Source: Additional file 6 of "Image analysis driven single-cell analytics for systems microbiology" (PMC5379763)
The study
The authors present BaSCA, an automated image-analysis pipeline that segments bacterial cells in time-lapse movies, tracks them, builds lineage trees and extracts properties of each cell and colony.

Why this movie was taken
It displays the pipeline's tracking output for the "SalPhase" movie, a phase-contrast recording of Salmonella enterica serotype Typhimurium that starts from four single cells. What is shown is not the raw image but the computed segmentation: each segmented cell is drawn on a black background in a false colour giving its generation index, as assigned by the tracking algorithm. Colours are not fluorescence. Colour bar, from 1 upward (each number appears to mark the lower edge of its colour): white 1, orange 2, yellow 3, cyan 4, blue 5, green 6, magenta 7, red 8, grey 9. Single panel; the frame number is printed on top (000 to 085), with 5 min between original frames, so about 7 h in total. No scale bar; original images 1360 x 1024 pixels.

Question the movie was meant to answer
How does the generation index of the cells change over time, and how does it compare within and between the descendants of different starting cells?

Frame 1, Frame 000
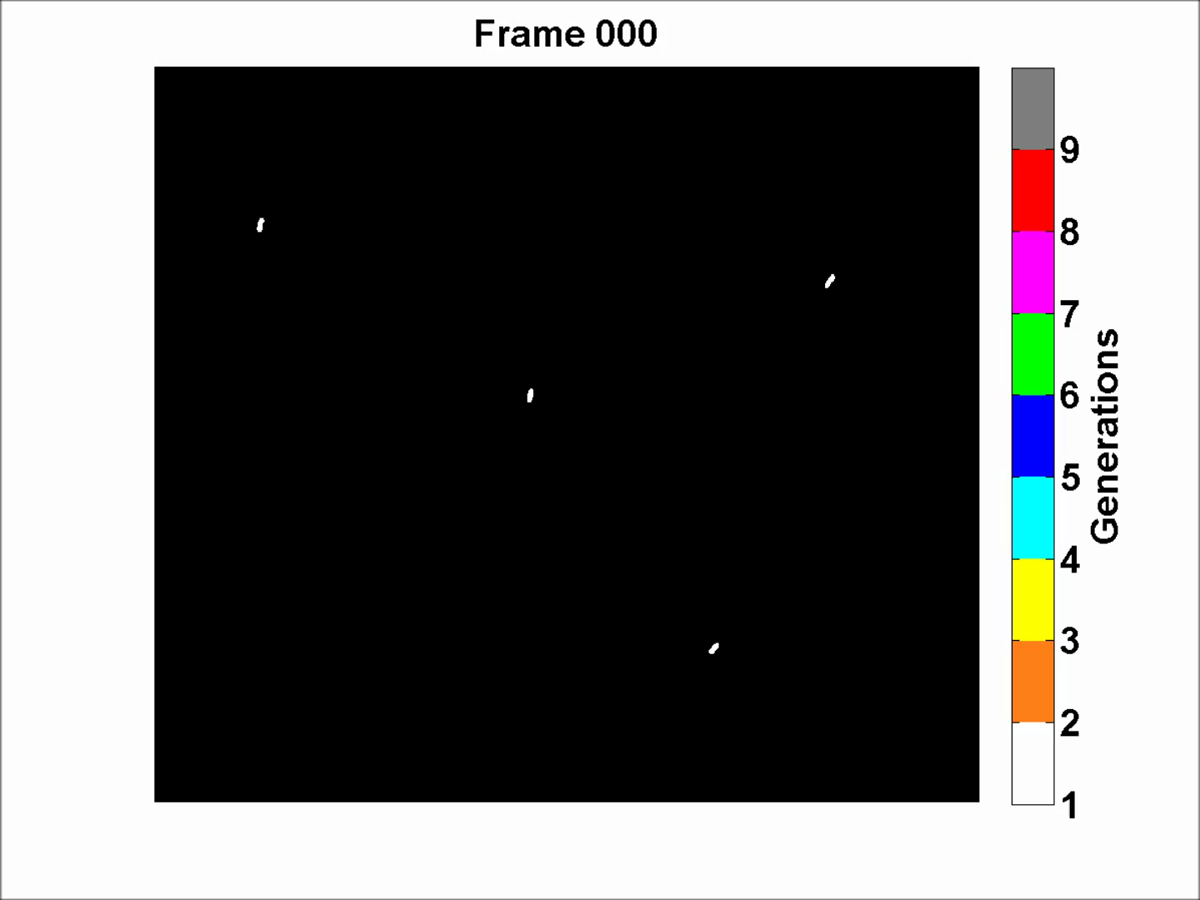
Four *Salmonella* Typhimurium cells, each the founder of a future colony, sit far apart at the start of the recording. All are assigned generation 1, a label that only starts the count: their earlier ancestry, age and position in the cell cycle are unknown.

Each founder is a short rod. In *Salmonella* and its relative *E. coli*, such a rod grows by inserting new peptidoglycan along its side wall, guided by MreB, while it copies and segregates its chromosome. A ring of FtsZ then assembles at midcell and directs the septum that splits the rod into two similar daughters. Each daughter inherits one old pole and one newly made pole. None of this machinery is visible here, since the outlines are computed from phase-contrast images and report only cell shape, position and assigned generation.

The index should rise by one at each division, so the movie probes how quickly each lineage divides and how far sisters, cousins and separate families drift out of step. Differences could come from unequal lag, birth size or growth rate, and tracking errors could mimic them.

For now the founders are compact and undivided, with no neighbours touching them. One frame cannot show whether they are already growing or still in lag.

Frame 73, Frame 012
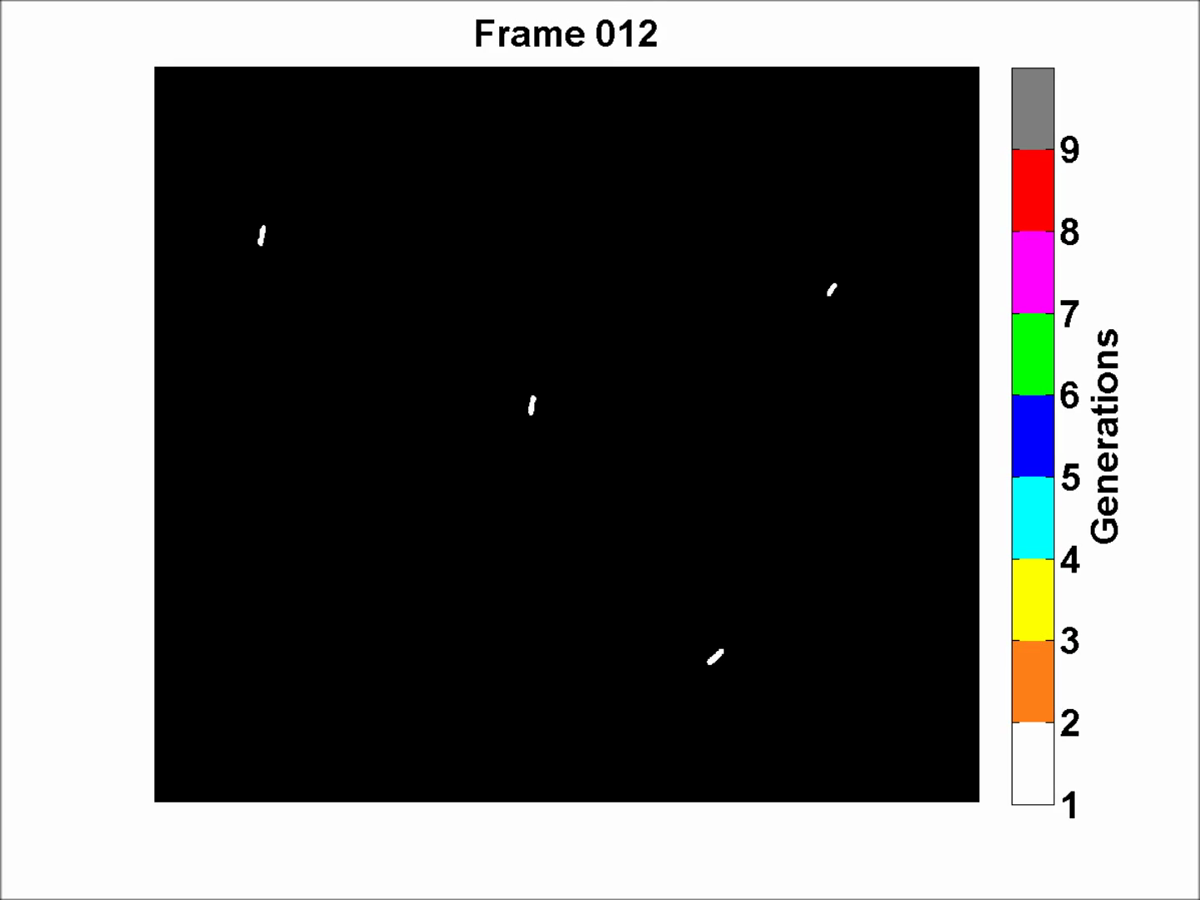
Three of the four founders are now growing, while the upper-right founder lags. Over the hour, these three rods lengthen by roughly 50–60% without obviously widening, as expected if new wall goes into their sides. Most of the gain comes in the second half, which fits cells leaving lag phase and speeding up as they rebuild ribosomes and metabolism after transfer. The outlines alone cannot show that cause.

The upper-right founder, slightly the longest at the start, gains less than a tenth in length. It may have a longer lag or be stressed. All four shift together, so this is drift of the field, not swimming.

No founder has divided, so all remain generation 1. In rich medium at 37 °C, *Salmonella* can double in about 20–30 minutes, making this hour slow. The families are thus already diverging in growth before the index can register it, and the upper-right one will probably divide last.

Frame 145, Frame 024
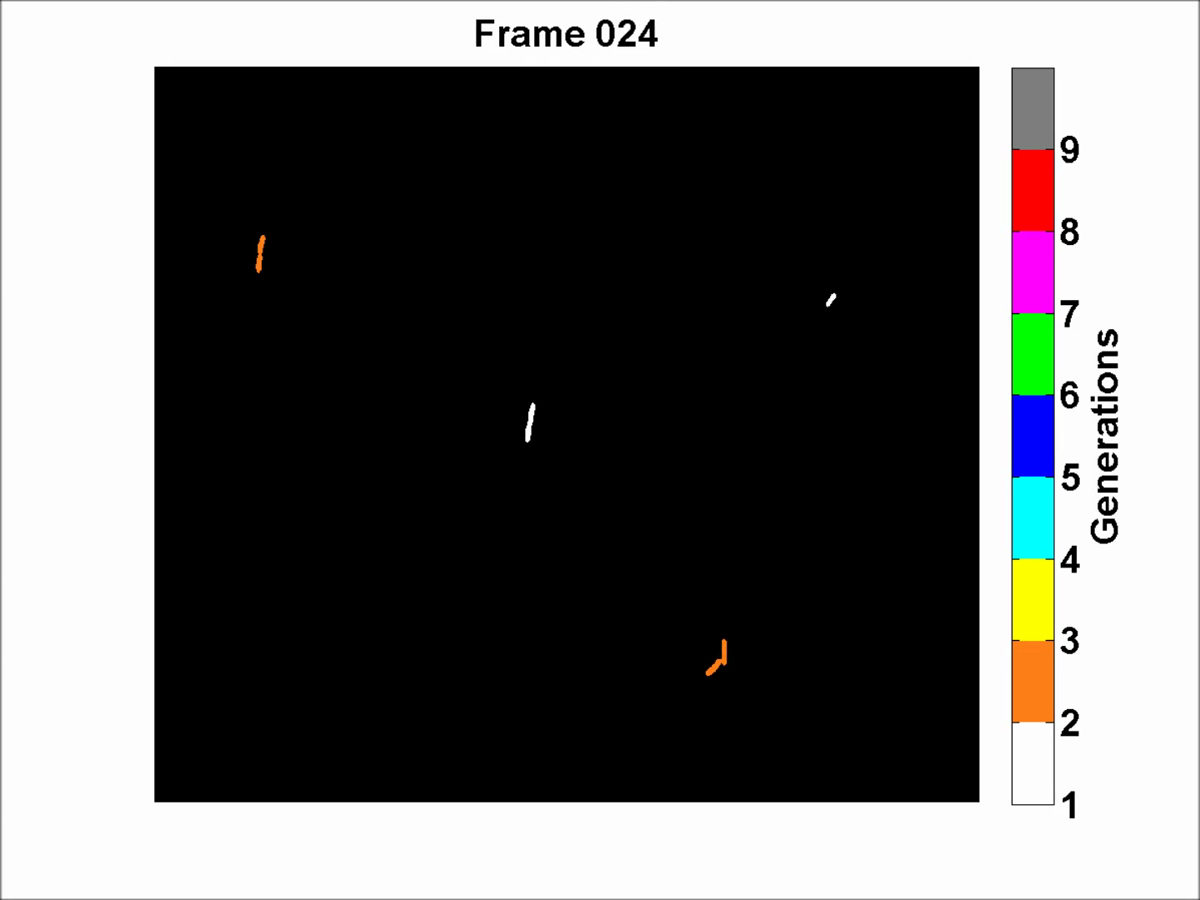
The founder families now separate in division timing as well as growth. The lower-right founder divides first, between 90 and 100 minutes, and the upper-left one between 110 and 120, moving both pairs to generation 2. The central rod has also roughly doubled in length over the hour, to about the combined length of the upper-left sisters, yet stays generation 1. It may be about to divide, having completed its septum later, or its constriction may still be too shallow for the segmentation to split.

The lower-right rod was already bending before its division was called, and its daughters now meet at a sharp angle. They probably remain in contact at their new poles, which act as a hinge while elongation against the substrate pushes the cells aside. The upper-left sisters still lie end to end.

The upper-right founder has not lengthened in two hours, which supports prolonged lag, dormancy or damage; outlines cannot tell these apart.

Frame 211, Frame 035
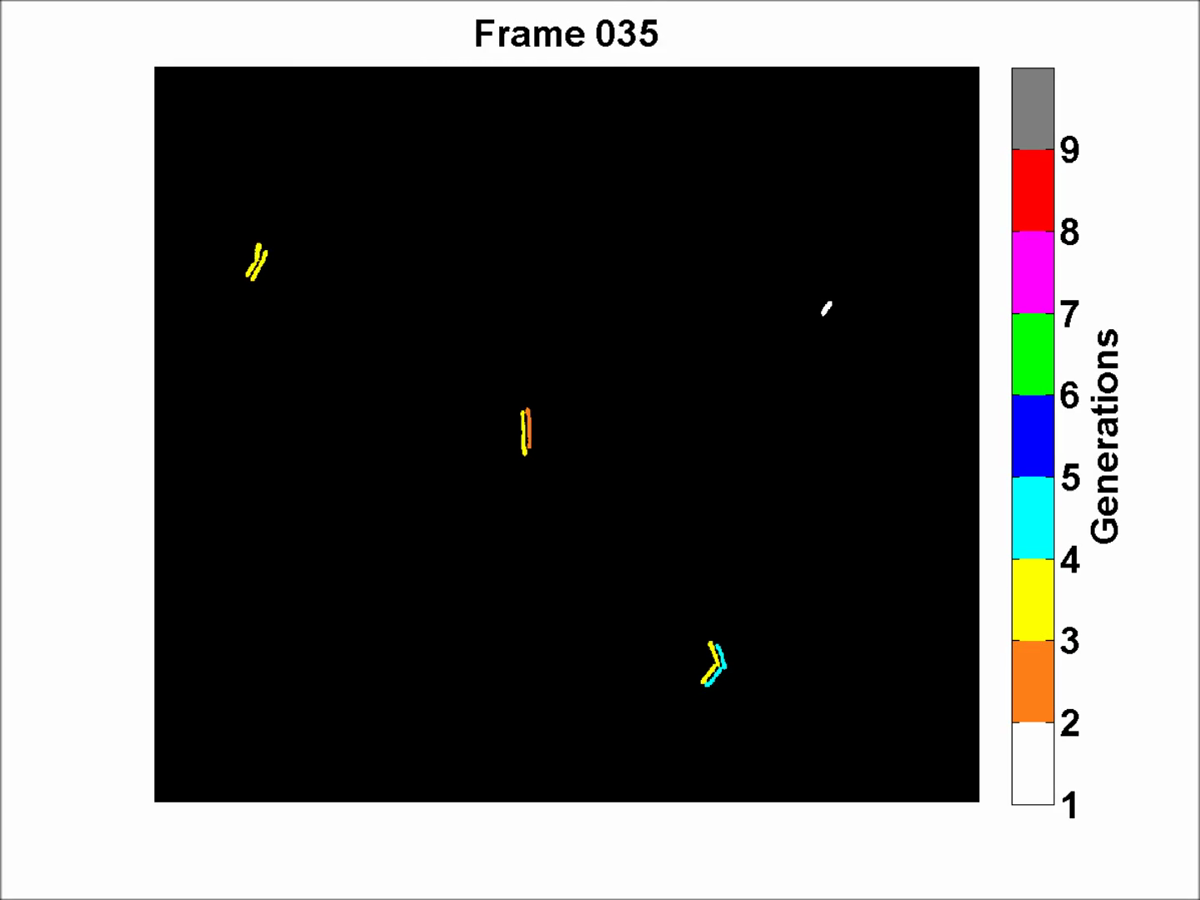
The three growing families have left lag and now cycle much faster: founders took about 95–140 minutes to divide, while most later divisions follow within about 25–50 minutes. The central rod kept lengthening and was split only at 135–140 minutes, longer than its neighbours had been, although the raw phase recording of this field shows it pinched at the middle by about 130. One daughter divided again by 170 minutes, perhaps because large newborns need less time to reach division size; the slightly late call of the first septum shortens this interval by at most about 10 minutes.

Sisters are drifting apart. In the lower-right family, one second-generation cell divided at 130–135 minutes and the other at 155–160; descendants of the earlier one have now reached generation 4 while their cousins remain at 3. The upper-left sisters divided closer together, and all their progeny, four cells, are generation 3.

Daughters also slide past one another into parallel rows, probably as elongation and cell-to-cell adhesion fold the end-to-end chains.

The upper-right founder looks slightly larger, possibly a first sign of growth, but remains undivided.

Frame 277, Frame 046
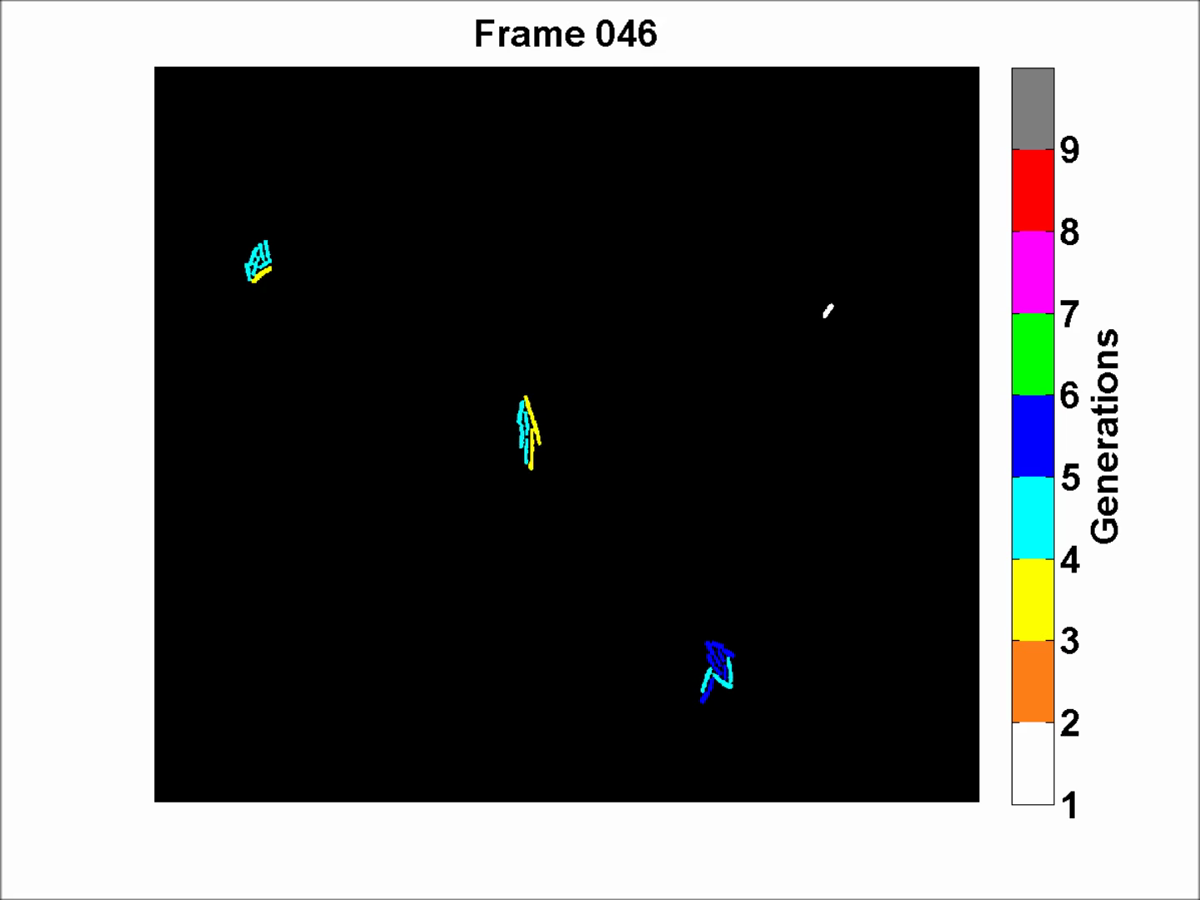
The three active families keep dividing, but division timing diverges most inside the central one. Its late second-generation cell finally divided at 185–190 minutes. The daughters on the opposite side reached generation 4 by 205–210, yet this later pair is still generation 3 at 230, at least 40 minutes after birth. Both cells have kept elongating to well beyond their cousins' length, so division, rather than growth, is what is delayed. The raw phase recording agrees: one of the pair shows its first clear constriction only at about 230 minutes, so the septum itself is late, rather than made on time and missed.

In the lower-right family, the lagging cousins divided by 190 minutes, making all its cells generation 4. Generation 5 appeared by 220 minutes and now predominates, so that early gap was not simply inherited. The upper-left family is mostly generation 4, with one generation 3 cell left, and is packing into a compact patch as neighbours wedge alongside one another.

The upper-right founder shows no sustained lengthening; dormancy or damage remains plausible.

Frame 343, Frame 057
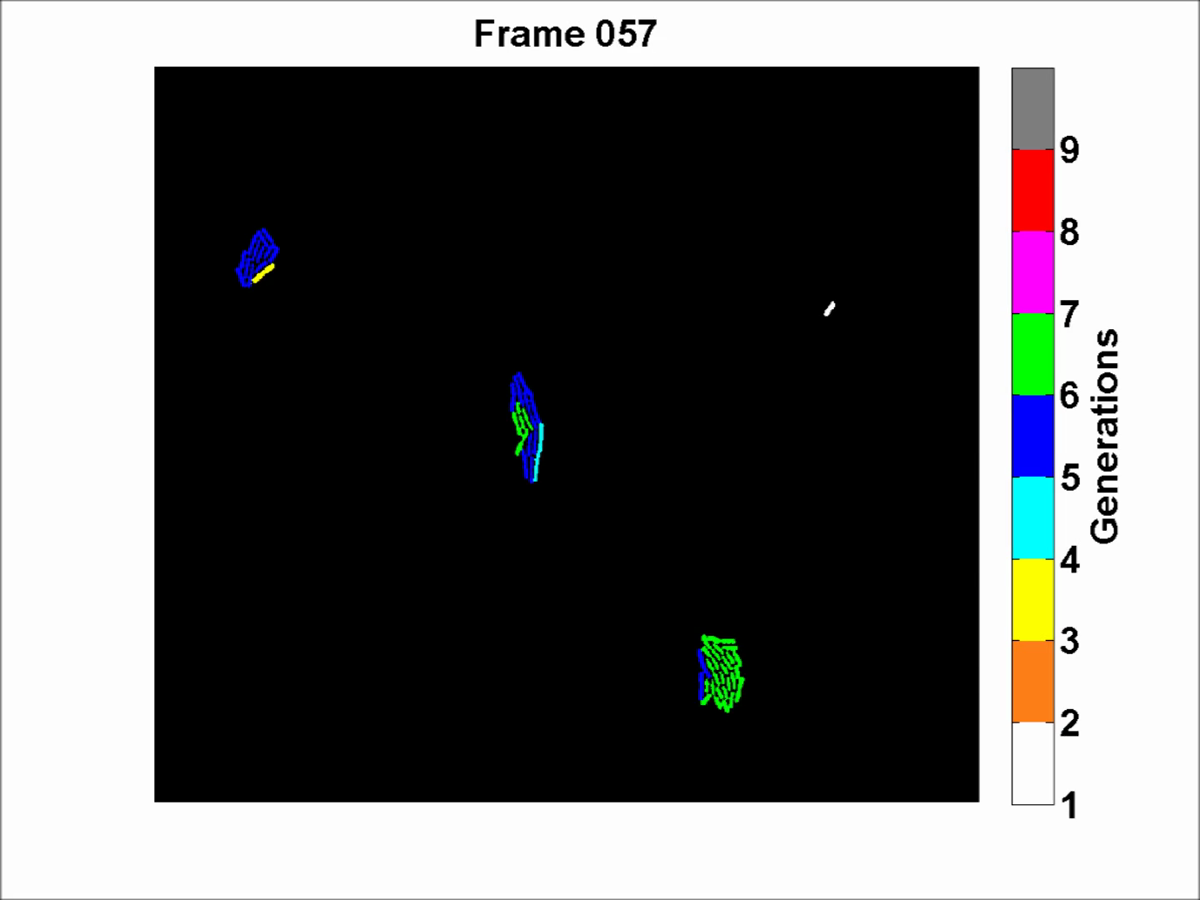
The lower-right family goes through an almost synchronous round of division. Its last generation 4 cells divide by 255 minutes; generation 6 appears by 265 and makes up about 85% of its cell area by 285, roughly 45 minutes after the previous wave. Similar growth rates and size at division could keep these relatives in step without signalling. As its cells elongate and wedge together, they close the open angle in the folded chain.

The central family spans generations 4 to 6. Its overdue generation 3 pair divided at 230–240 minutes, but one resulting generation 4 cell remains undivided and about twice its neighbours' length. The raw phase image still shows no clear gap in it, which supports delayed division in a cell that keeps growing.

The upper-left family moves to generation 5 except for one generation 3 cell. Unlike the central straggler, this cell lengthens only about 10% in the last hour. In the raw recording it is one smooth, wide rod rather than two cells merged by segmentation, so it is probably slowing toward arrest. It is one of only four third-generation cells, so its failure removes up to a quarter of the family's future growth. Over this interval the family needs about 56 minutes to double in area, against 46–48 for the other two.

The upper-right founder remains undivided without net growth.

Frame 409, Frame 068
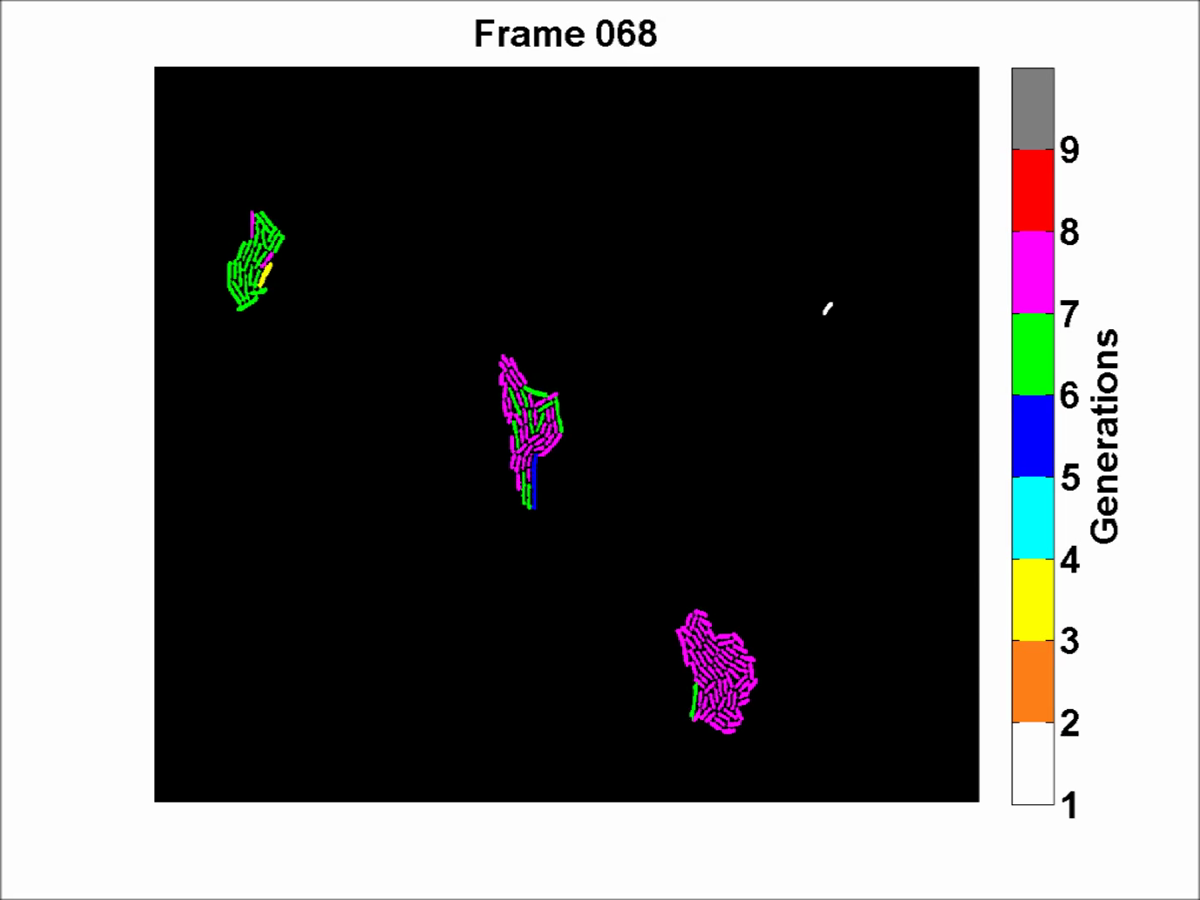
The lower-right family completes nearly another whole round of division. Its last generation 5 cells divide by 300 minutes, generation 7 appears by 305, and by 340 one elongated generation 6 cell remains at the colony edge. The late dividers lie on the flank that also divided late last round. Their cycle is therefore probably shifted rather than slow, with birth timing carried over from mother to daughters.

The central straggler divides at 290–295 minutes, showing that it could still septate. One generation 5 cell, apparently its daughter, is again far longer than its neighbours and undivided at 340, while most of the family has reached generation 7. The raw phase recording shows no clear gap along it, so this branch is making its septa late while growth continues. Growing cells also bow outward from the old kink, buckling the colony and leaving gaps.

The upper-left family moves to generation 6, with its first generation 7 cells by 340, about 30 minutes behind. Its thick generation 3 cell neither divides nor clearly lengthens. It remains one wide rod in the raw images, which supports arrest rather than two cells merged by segmentation. The upper-right founder is still not growing.

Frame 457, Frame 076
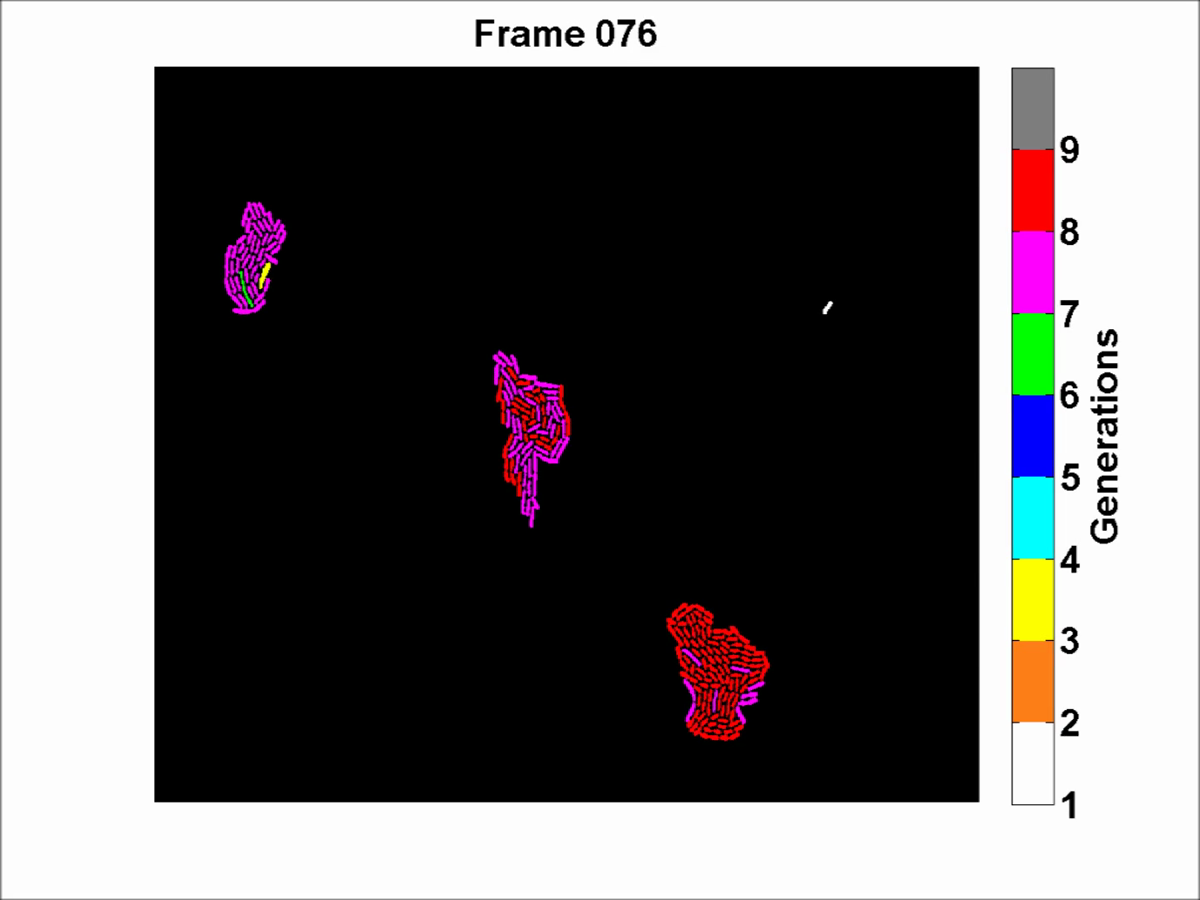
Growth falters in all three active colonies at once. Until about 355 minutes each gains roughly 6–9% in area every 5 minutes; in the raw phase recording this drops to 1–2% at 355–365 and climbs back to 4–5% by 380. Colonies of very different size slow together, so crowding or local depletion is unlikely; a shared disturbance such as cooling is my guess. Division goes on: in the lower-right family generation 8 rises from scattered cells to nearly the whole colony between 350 and 380 while area grows little, leaving shorter cells. *E. coli* likewise keeps dividing as growth slows after a cold shock (PMC13336770).

The central straggler catches up. Its generation 5 filament pinches near the middle at about 345, the resulting generation 6 cells show further constrictions by 360–370, and all are generation 7 by 370. With so little growth, these septa probably used length, and perhaps chromosomes, accumulated earlier; FtsZ-starved *E. coli* filaments likewise keep potential division sites that later all become active (PMC5061873). Generation 8 appears elsewhere in this family by 355.

Late lower-right cells lie on both flanks and inside, so position does not explain them. The upper-left family is mostly generation 7, its generation 3 cell unchanged; the upper-right founder shows no growth.

